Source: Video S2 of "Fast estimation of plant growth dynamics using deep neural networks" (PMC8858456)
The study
The authors test whether SLEAP, a neural-network tool made for tracking animal poses, can follow plant organs in time-lapse videos of several species, views and lighting conditions.

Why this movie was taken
It is the Arabidopsis phototropism case. Germinated Arabidopsis thaliana seedlings (no genotype given) sit in a small printed case that leaves only the hypocotyl exposed; the roots are held between the case wall and a phytagel block. They are kept in darkness, apart from one 10 s blue-light pulse from LEDs on the left side; the frame of the pulse is not stated. Side view, one panel, imaged with near-infrared flashes (940 nm), one picture every 10 min, 180 pictures (about 30 h). There is no fluorescent marker. Coloured dots and lines are the SLEAP skeleton drawn on the plants, one colour per individual, five points each: shoot base, midpoint(s), branching point and leaf tips. The paper lists four tracked individuals. No clock or scale bar.

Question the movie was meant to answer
How do the shoots grow and change orientation over time, and how well do the drawn points follow them?

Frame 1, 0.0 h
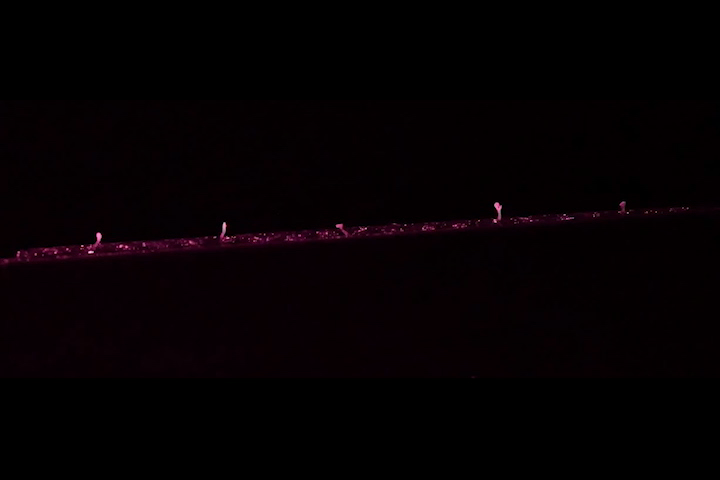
These Arabidopsis seedlings are at the start of dark growth: five short shoots stand above the case edge, each little more than a stub, with the upper end often swollen or bent over where the cotyledons and probably the apical hook lie. They differ in height and tilt, which suggests slightly staggered germination or different depths in the case. No skeleton points are clearly visible yet, so tracking cannot be judged, and one of the five may be the plant left out of the four listed.

In darkness, Arabidopsis hypocotyls are known to lengthen almost entirely by cell expansion, fuelled by seed reserves. Active PIF transcription factors and COP1 promote this elongation and keep the cotyledons closed. The 940 nm flashes lie beyond the main absorption of phytochromes and blue-light receptors, so imaging should leave this programme largely undisturbed.

The blue pulse tests steering. Phototropins, mainly phot1 at low doses, detect a light gradient across the hypocotyl; auxin then accumulates on the shaded side, whose cells expand faster and bend the shoot toward the light, here the left. Gravity sensing by starch-filled plastids in the endodermis opposes that bend and can later straighten the shoot. The present tilts differ between plants, so they give no sign of a shared response to light.

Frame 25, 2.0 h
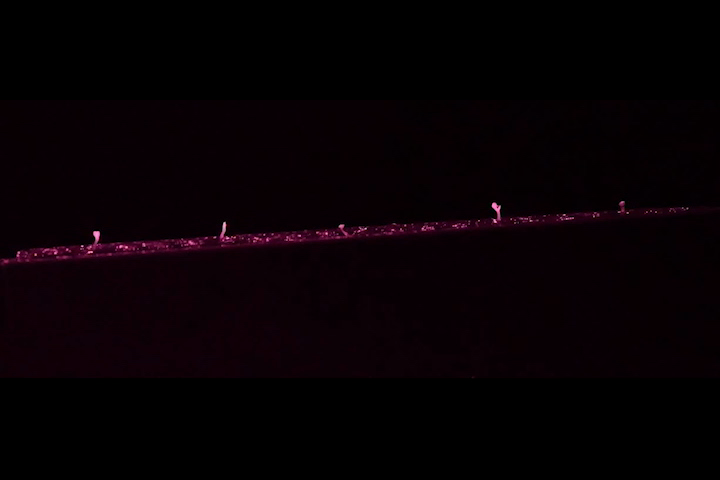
The seedlings are reorienting their tops slightly while their hypocotyls gain almost no height, so rapid dark elongation is not yet evident. The seedling at the left end changes most: over the two hours its tip drifts a little left and its rounded top becomes broader and faintly notched, as if the two cotyledons were parting or the top were rotating to show both. The fourth seedling's forked top also edges left, whereas the third's tip shifts right; the second and fifth hardly move.

These small, mixed movements fit nutation, in which uneven cell expansion around the hypocotyl swings the tip, or gradual changes in hook and cotyledon angle. A shared phototropic bend is not supported, although weak early curvature in the two left-moving plants cannot be excluded without the pulse time. The slow elongation may mean that most hypocotyl cells have not entered their fast expansion phase, or that growth is still recovering from handling or earlier light.

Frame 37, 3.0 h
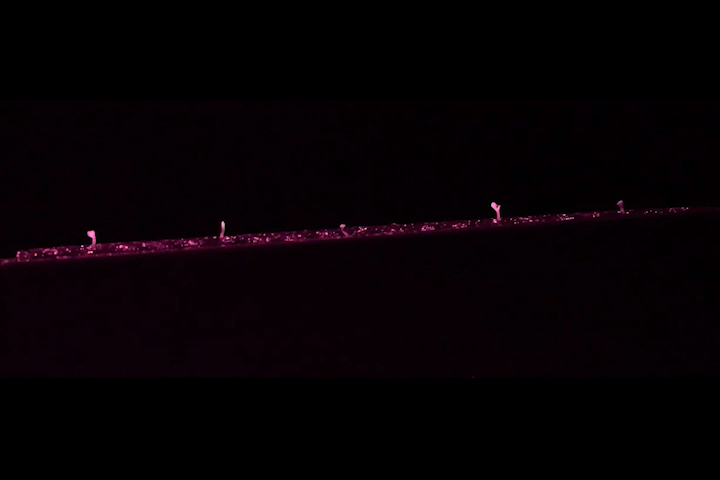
The leftmost seedling is now bending steadily to the left, so cells on the right flank of its hypocotyl are probably expanding faster than those on the left. Its stem started leaning slightly right, passed upright and now arches left, turning through roughly 25 degrees in the hour and carrying the two-lobed cotyledon head with it, while the base stays put and height barely changes. This is differential growth with little net elongation.

The second seedling's tip also edges from a right lean toward upright, and the fifth's short shoot swings the same way by about 10 degrees; the fourth moves left only marginally, and the third scarcely moves. The leftward bias is stronger than before, so an early phototropic response is more plausible: auxin redistributed to the shaded flank could produce bending at this speed. The leftmost plant is also nearest the LEDs, although its stage may matter more. Gravitropism could explain the second and fifth plants' return toward upright but not the leftmost's continued leftward bend, whereas nutation could explain all of them. Without the pulse time, the cause remains open. Tracking still cannot be judged, as no skeleton is discernible.

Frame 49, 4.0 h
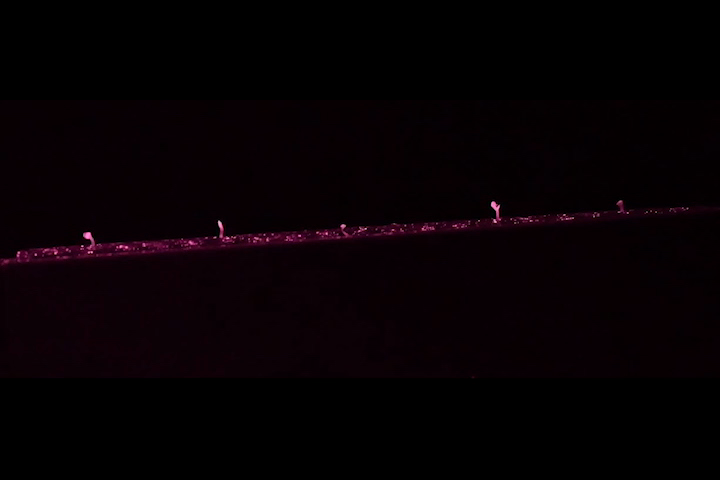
The two leftmost seedlings are now bending the same way, so uneven cell expansion across the hypocotyl has gone from one clear case to two. The second seedling's tip swings steadily past upright into a left-leaning arc, by roughly 15 degrees over the hour. The leftmost plant leans a further 20 degrees or so, mostly in the first three quarters of the hour, and its cotyledon head sinks slightly as the tilt now involves most of the exposed stem. Both bases stay put and neither hypocotyl clearly lengthens, so the right flank is probably outgrowing the left.

Gravitropic righting no longer explains the second plant, because it has overshot vertical. Matching direction and timing strengthen phototropism, with phot1-driven auxin redistribution the likely cause, and the rate is plausible for Arabidopsis. Coincident nutation remains possible: the fourth and third plants hardly change, and the fifth has stopped near upright instead of continuing left. Those plants may be growing too slowly to bend, or may have received less light farther from the LEDs. No reversal is visible yet, and no skeleton can be discerned.

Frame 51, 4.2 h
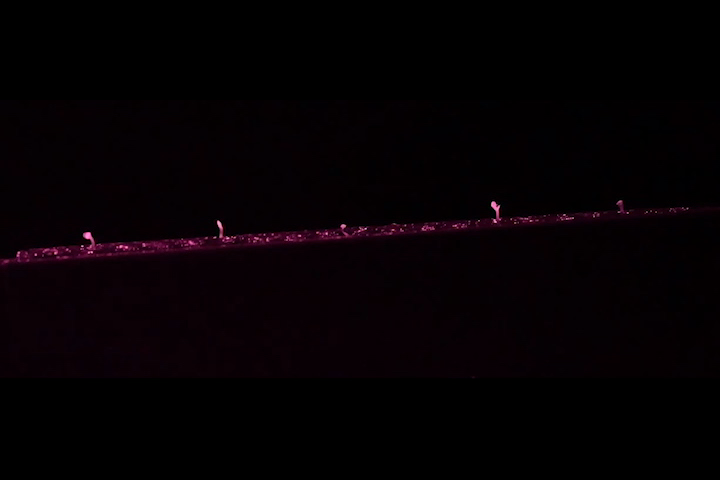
The seedlings hold essentially the same posture over this single 10-minute step. The second plant's tip may edge a little further left, in line with its earlier swing, but the shift is barely above frame-to-frame jitter. The leftmost plant keeps its leftward arch, and the third, fourth and fifth do not measurably move or lengthen.

This is expected if bending comes from uneven cell expansion: at about 15 degrees per hour, ten minutes would give only two or three degrees. The bend has neither reversed nor visibly sped up, so phototropism and nutation remain equally open.

The dark background changes tone faintly, which could be stray light or just compression, so it cannot date the blue pulse. That matters, because a pulse given now could not have caused the earlier bends, and my stronger leaning toward phototropism at 4.0 h should stay provisional.

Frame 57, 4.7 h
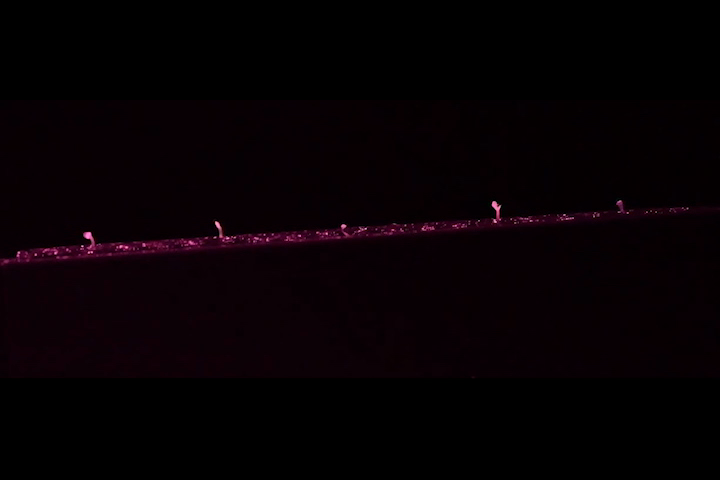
The second seedling keeps bending left, and if anything faster, so cells on its right flank are probably outgrowing those on its left by a growing margin. Over the half hour its tip swings left by about 9 degrees while its base stays fixed and the shoot gains no clear height. That is nearer 18 degrees per hour than the roughly 15 of the hour to 4.0 h, and there is no sign of straightening.

The leftmost plant, which began bending first, now holds its arch with almost no further movement. Growth on its two flanks may have evened out, perhaps as gravity sensing begins to oppose the lean, or the plant may be pausing at the turning point of a nutation swing. Half an hour is too short to separate these. A later return toward upright would fit either gravitropic righting or nutation.

The third, fourth and fifth seedlings show no clear leftward bending or elongation, so the response is still not shared across the row, and phototropism remains unproven. The first faint tracking point now shows, just beyond the second plant's tip.

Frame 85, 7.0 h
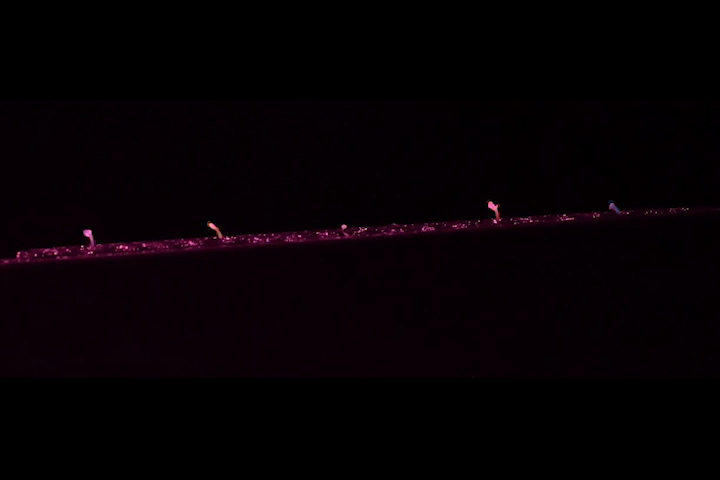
Leftward bending has spread along the row, so uneven expansion of hypocotyl cells is no longer confined to the two leftmost plants. The second seedling bends by a further 25 degrees, all of it before about 6.3 h, and then holds. Its tip stays at nearly the same height despite the greater lean, so the hypocotyl has also lengthened a little. The fifth swings into a clear left lean, mostly between about 5.3 and 6.7 h, and its whole short shoot shifts where it leaves the case, so part of that bend may lie in tissue hidden below the edge. The fourth's forked top turns left by about 15 degrees over a similar period, while the stubby third barely moves.

This shared direction favours phototropism over independent nutation. Yet onsets spread over hours fit poorly with one brief pulse, unless plants differ in readiness or some early bends had another cause. Distance from the LEDs does not explain the fifth outpacing the fourth. The leftmost plant, first to bend, eases slightly as it lengthens: its lower stem steepens while the head stays out to the left. That could be early gravitropic correction or autostraightening.

The skeleton is now faintly visible on the second, fourth and fifth plants. It follows their turns, though the fifth's tip point floats just beyond its head.

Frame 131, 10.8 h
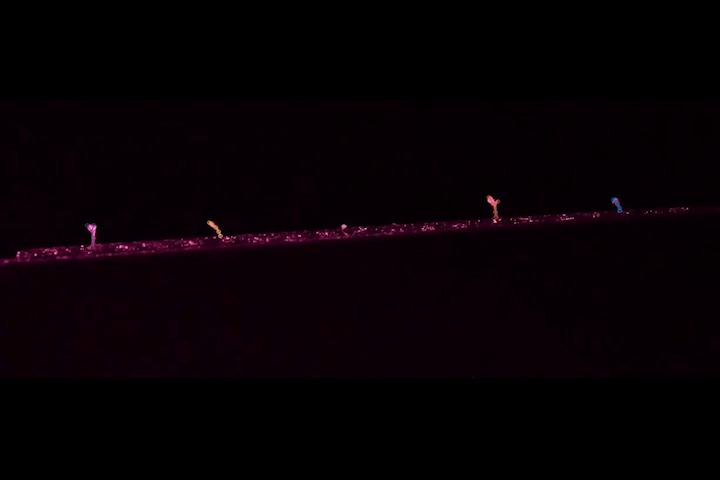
The hypocotyls are now swinging back and forth rather than holding a leftward bend, so the flank whose cells expand faster is probably changing over time. The second seedling rises partway toward upright by about 8.5 h, then leans left again. The fifth straightens mainly between 8.0 and 9.0 h, stays up until about 9.7 h and tips left again by 10.8 h. The leftmost stays arched until about 9.6 h, then becomes nearly vertical, mostly between 10.0 and 10.8 h, and the fourth's stem also eases upright by 10 degrees or more. Net elongation is now plain: the leftmost and fourth shoots are about a quarter longer than at 7.0 h.

These unsynchronised reversals favour nutation, perhaps with gravitropic correction, and weaken my 7.0 h preference for phototropism. Gravity alone would not explain the renewed leaning without overshoot, since the second plant turns back before reaching vertical. A lasting leftward bias could still be phototropic.

The leftmost plant's cotyledons now show as a fork, through parting or rotation. Skeletons follow every plant except the stubby, nearly static third, probably the one left out of the four.

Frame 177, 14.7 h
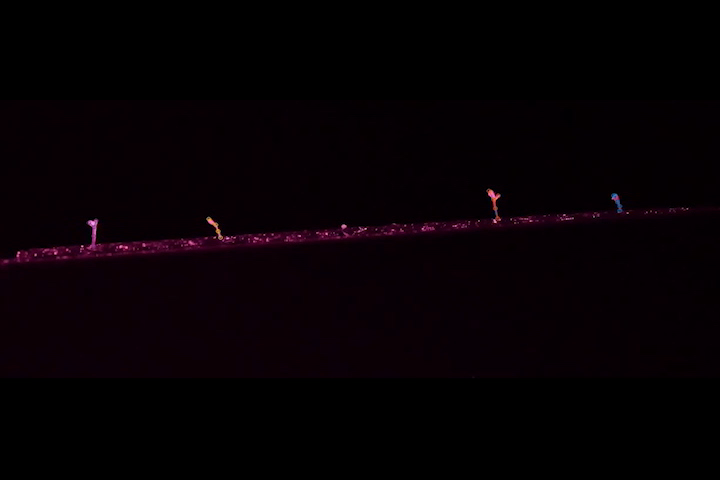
Elongation is now easier to see: the leftmost, fourth and fifth hypocotyls stand clearly taller, by roughly a fifth to a quarter, and the leftmost and fourth stay near upright. Their cells are probably expanding around the whole stem, with only small flank differences. The second gains a little height, while the third remains a stub.

Steering still differs between plants. The fifth seedling rises from its left lean, stands nearly upright at about 12.8-13.5 h, then tips left again by 14.7 h. Its last upright phase was centred near 9.5 h, so this second swing follows after a little under four hours, which strengthens nutation for this plant; gravitropic correction may help return it upright. For comparison, sunflower hypocotyls circumnutate with a period near 2.7-2.9 h [PMC5651625], so a cycle of a few hours is reasonable. The leftmost's head dips slightly left around 12 h, then recovers, whereas the second keeps its lean with only slight straightening.

The second plant's persistent tilt could include a phototropic component, but no new shared leftward bend marks the pulse. Skeletons keep up with both the lengthening and the fifth plant's reversal.

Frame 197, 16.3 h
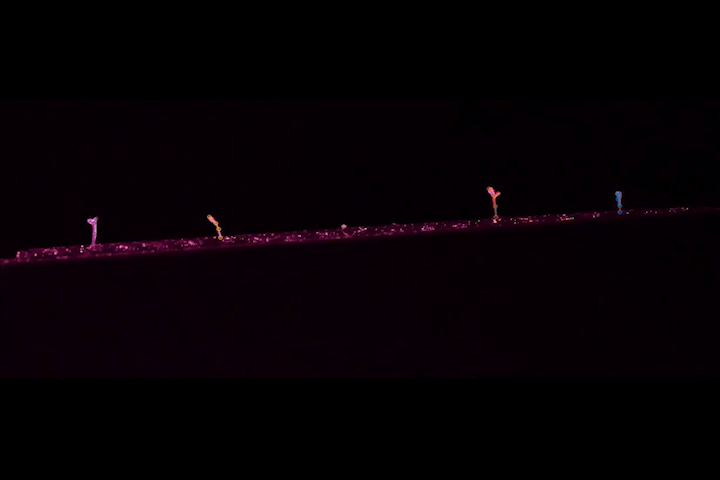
The fifth seedling rights itself again, so cells on its left flank have probably begun to outgrow those on its right. It keeps its left lean until about 15.6 h, then rises almost to vertical by 16.3 h, turning some 15-20 degrees in about forty minutes. The apparent shoot length does not shrink, which argues against a swing mainly toward or away from the camera.

This return comes a little over three hours after the previous upright phase, with the plant still rising, so its swings keep a fairly regular spacing of nearly four hours. That repetition suits nutation, with gravitropic correction contributing to the upright phase. Because the whole stem seems to pivot near its base, contact with the case could still affect the speed, but a chance release would not explain a third swing on the same schedule.

The leftmost and fourth hypocotyls stay near upright and lengthen only slightly, the second eases from its lean by a few degrees, and the third remains a stub. No shared turn marks the light pulse. The skeleton follows the fifth through its quick swing.

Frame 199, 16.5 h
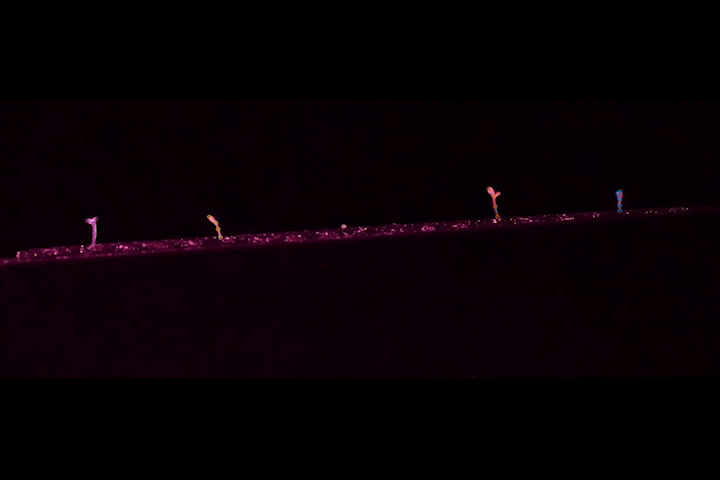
The fifth seedling finishes its swing toward vertical in this ten-minute step, turning only two or three degrees more where each earlier step gave about four. Its quick righting is therefore slowing as it nears upright. Growth on its two flanks may be evening out as gravity sensing finds it vertical, or a nutating stem may be approaching its turning point; one step cannot separate these.

The leftmost plant's head edges left by two or three degrees, close to frame-to-frame jitter, and its left cotyledon tip sits marginally farther out while the lower stem stays in place. This could be the start of a small nod of the upper stem, slight cotyledon parting or rotation of the head. The overlaid tip point exaggerates the shift, so I would not call it opening. No hypocotyl clearly lengthens, the second keeps its left lean and the third remains a stub. No shared turn suggests a response to the blue pulse.

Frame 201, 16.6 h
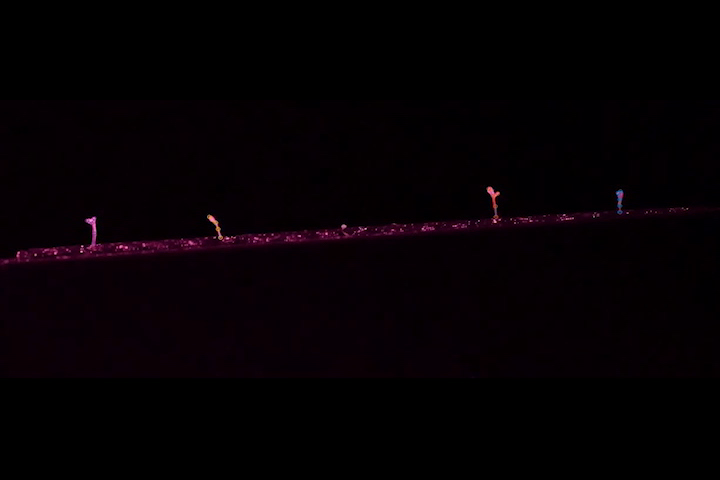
The fifth seedling comes to rest near vertical in this ten-minute step, moving about two degrees at most. Its righting has tapered off over successive pictures rather than stopping abruptly, which fits growth on its two flanks evening out better than a stem springing free of the case.

The leftmost plant's upper stem now shows a slight left arch. Its head has moved left for a second step, by some four degrees in all since 16.3 h, while its lower stem stays fixed. Cells on the right flank of the upper hypocotyl are probably expanding a little faster, as in a small nutation nod. With that nod the right lobe reaches less far out, so the fork looks narrower and lopsided. A narrower fork gives no support to the cotyledon opening I considered at 16.5 h. The right tip point also jumped inward, so the overlay exaggerates the narrowing. The second and fourth hold their posture, no hypocotyl measurably lengthens and no shared turn marks the blue pulse.

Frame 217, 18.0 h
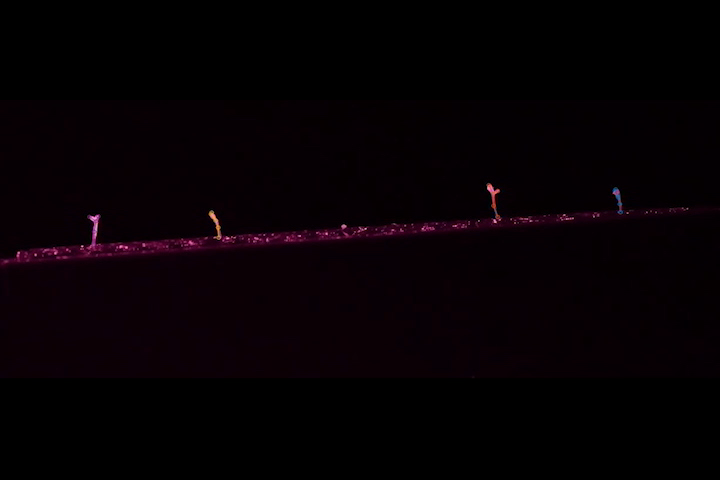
The seedlings keep growing with their flanks out of step: the second hypocotyl straightens and lengthens while the fifth begins another leftward swing. The second rises gradually by some 6-8 degrees. Its base-to-tip distance increases by about a tenth, so both flanks are probably expanding, with the left now faster. Gravitropic righting or nutation would fit.

The fifth stays near vertical until about 17.3 h, then tips left by about 10 degrees. This renewed bend, on much the same schedule as its earlier ones, suits nutation better than a stem simply resting upright after release from the case. Opposite turns in two plants argue against a shared response to the blue pulse.

The leftmost plant reverses its small left nod and its stem tilts slightly right, while its lower cotyledon lobe rises until the fork is nearly level. The tilt itself accounts for part of this; head rotation or cotyledon repositioning could add to it, so opening remains unproven. The fourth also lengthens by about a tenth; the third remains static. The skeletons follow the second plant's straightening and the fifth's new lean.

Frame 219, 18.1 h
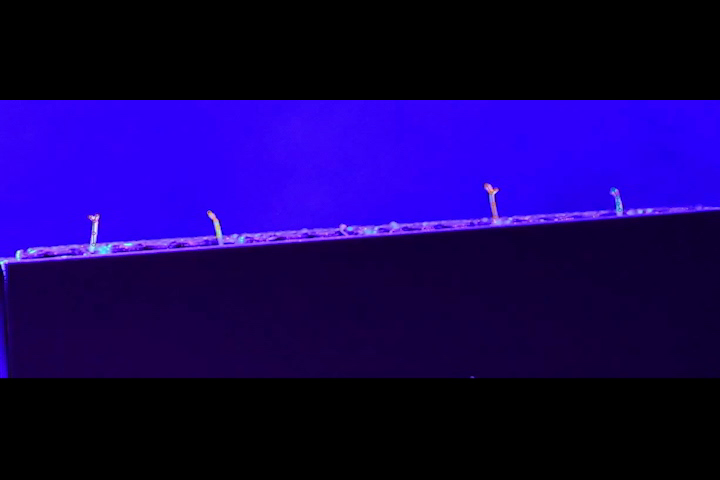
The seedlings have just received their blue-light pulse: the whole scene is lit in this frame alone so far, and the background describes only one such exposure. No hypocotyl measurably bends or lengthens over the step. The altered look of the cotyledon heads comes with the changed lighting, so it is not evidence of opening.

This dates the stimulus and corrects my earlier notes: none of the leftward bends before now, including the shared one at 7.0 h, can be a response to this pulse, leaving nutation and gravitropic correction as the likelier causes.

In etiolated Arabidopsis, phot1 activates within seconds to minutes and alters NPH3 phosphorylation, but the auxin difference and curvature take longer, typically tens of minutes, so stillness is expected. The pre-pulse baseline is a leftmost plant just right of upright, the fourth near upright, and the second and fifth already leaning left. A convincing phototropic response would be a synchronous further left turn, clearest in the two upright plants.

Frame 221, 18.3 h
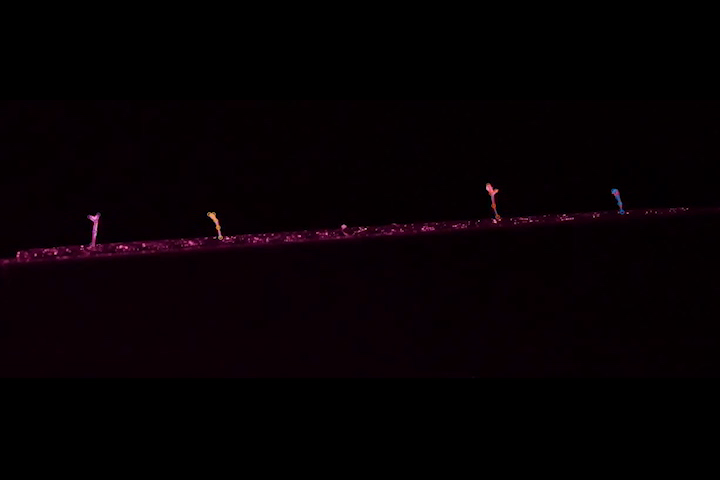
The seedlings are back in darkness within one ten-minute step, so the blue exposure was brief, which supports reading the 18.1 h frame as the single 10 s pulse. No hypocotyl has measurably bent or lengthened: the leftmost and fourth stay close to upright, the second and fifth keep their left leans, and the third remains a short, tilted stub. The leftmost plant's cotyledon fork is distinct again, so its altered look during the pulse came from the lighting.

Stillness here does not mean no response. In other work, a short pulse leaves phot1 signalling active for minutes after the light goes off, and the auxin gradient that follows takes longer to change cell expansion, so curvature should develop in the dark, probably over the next hour or two. Pulse-induced bending also has a bell-shaped dose response, so too weak or too strong a pulse could give little curvature. The skeletons still sit on the four tracked plants.

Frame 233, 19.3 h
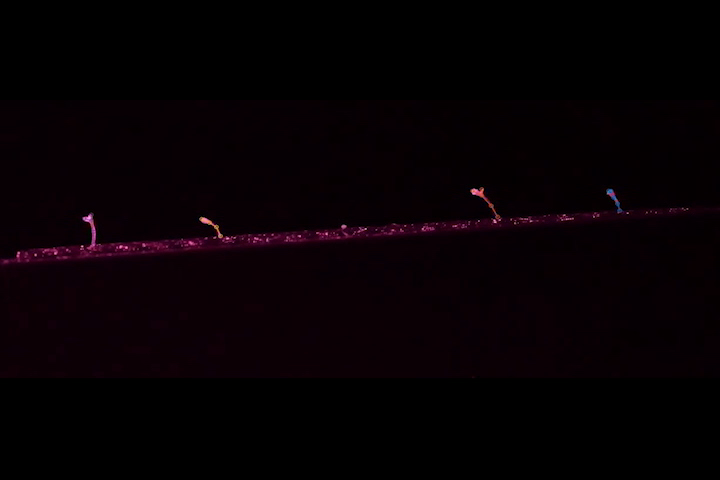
All four tracked seedlings are now bending left together, toward the LEDs, which is the synchronous turn expected of a phototropic response. The second and fourth clearly start by about 18.6 h, roughly half an hour after the pulse, and lean some 20-25 degrees further by 19.3 h. The leftmost reverses its slight right tilt only ten or twenty minutes later, but it bends about half as fast and has gained only some 12 degrees so far. The fifth adds about 10 degrees, some of which may continue its earlier swing.

Shared direction and timing make coincident nutation unlikely. Phot1 signalling has probably shifted auxin toward the right flank, whose cells now expand faster; the delay suits that route. The bend develops in darkness, so a brief pulse was enough and its dose effective. The nearest plant bends most slowly of the upright shoots, so distance from the LEDs does not set the pace. Gravitropic righting is not yet visible. The third stub stays still, probably lacking elongating tissue above the case. The skeletons follow all four bends.

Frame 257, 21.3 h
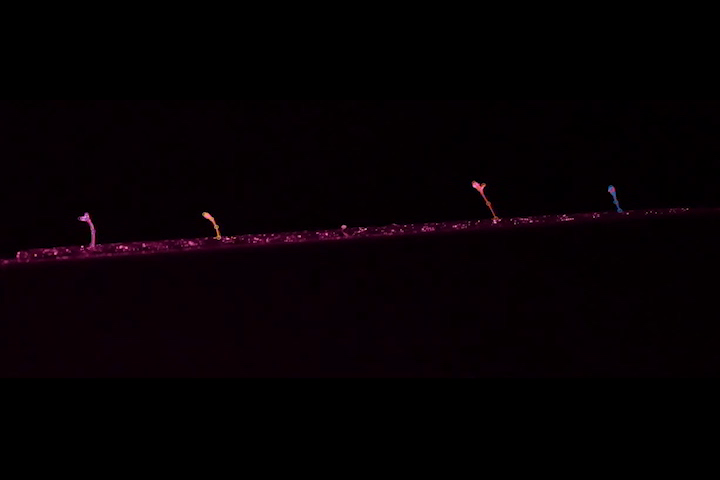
The seedlings pass from bending toward the light to righting themselves, as the flank that expands faster appears to switch. The left bend peaks about one and a half to two hours after the pulse in the second and fourth, which lean furthest around 19.5-20.0 h; by 21.3 h the fourth has risen by roughly 10 degrees and the second by 15 or more. The leftmost, slowest to bend, arches further until 20.0-20.6 h and only begins to recover. The fifth straightens by a few degrees.

With no further light, the auxin asymmetry set up by phot1 has probably faded, letting gravity sensing in the endodermis drive growth on the lower, left flank. The fourth's upper stem also loses its curve while the whole shoot still leans, so autostraightening may contribute; in etiolated Arabidopsis hypocotyls it is known to begin near the tip and move toward the base [PMC6105228]. Nutation alone is unlikely to reverse several plants together.

Base-to-tip distance increases in the second and fourth, partly through uncurling and probably partly through elongation. The third stub stays inert, and the skeletons follow the reversal.

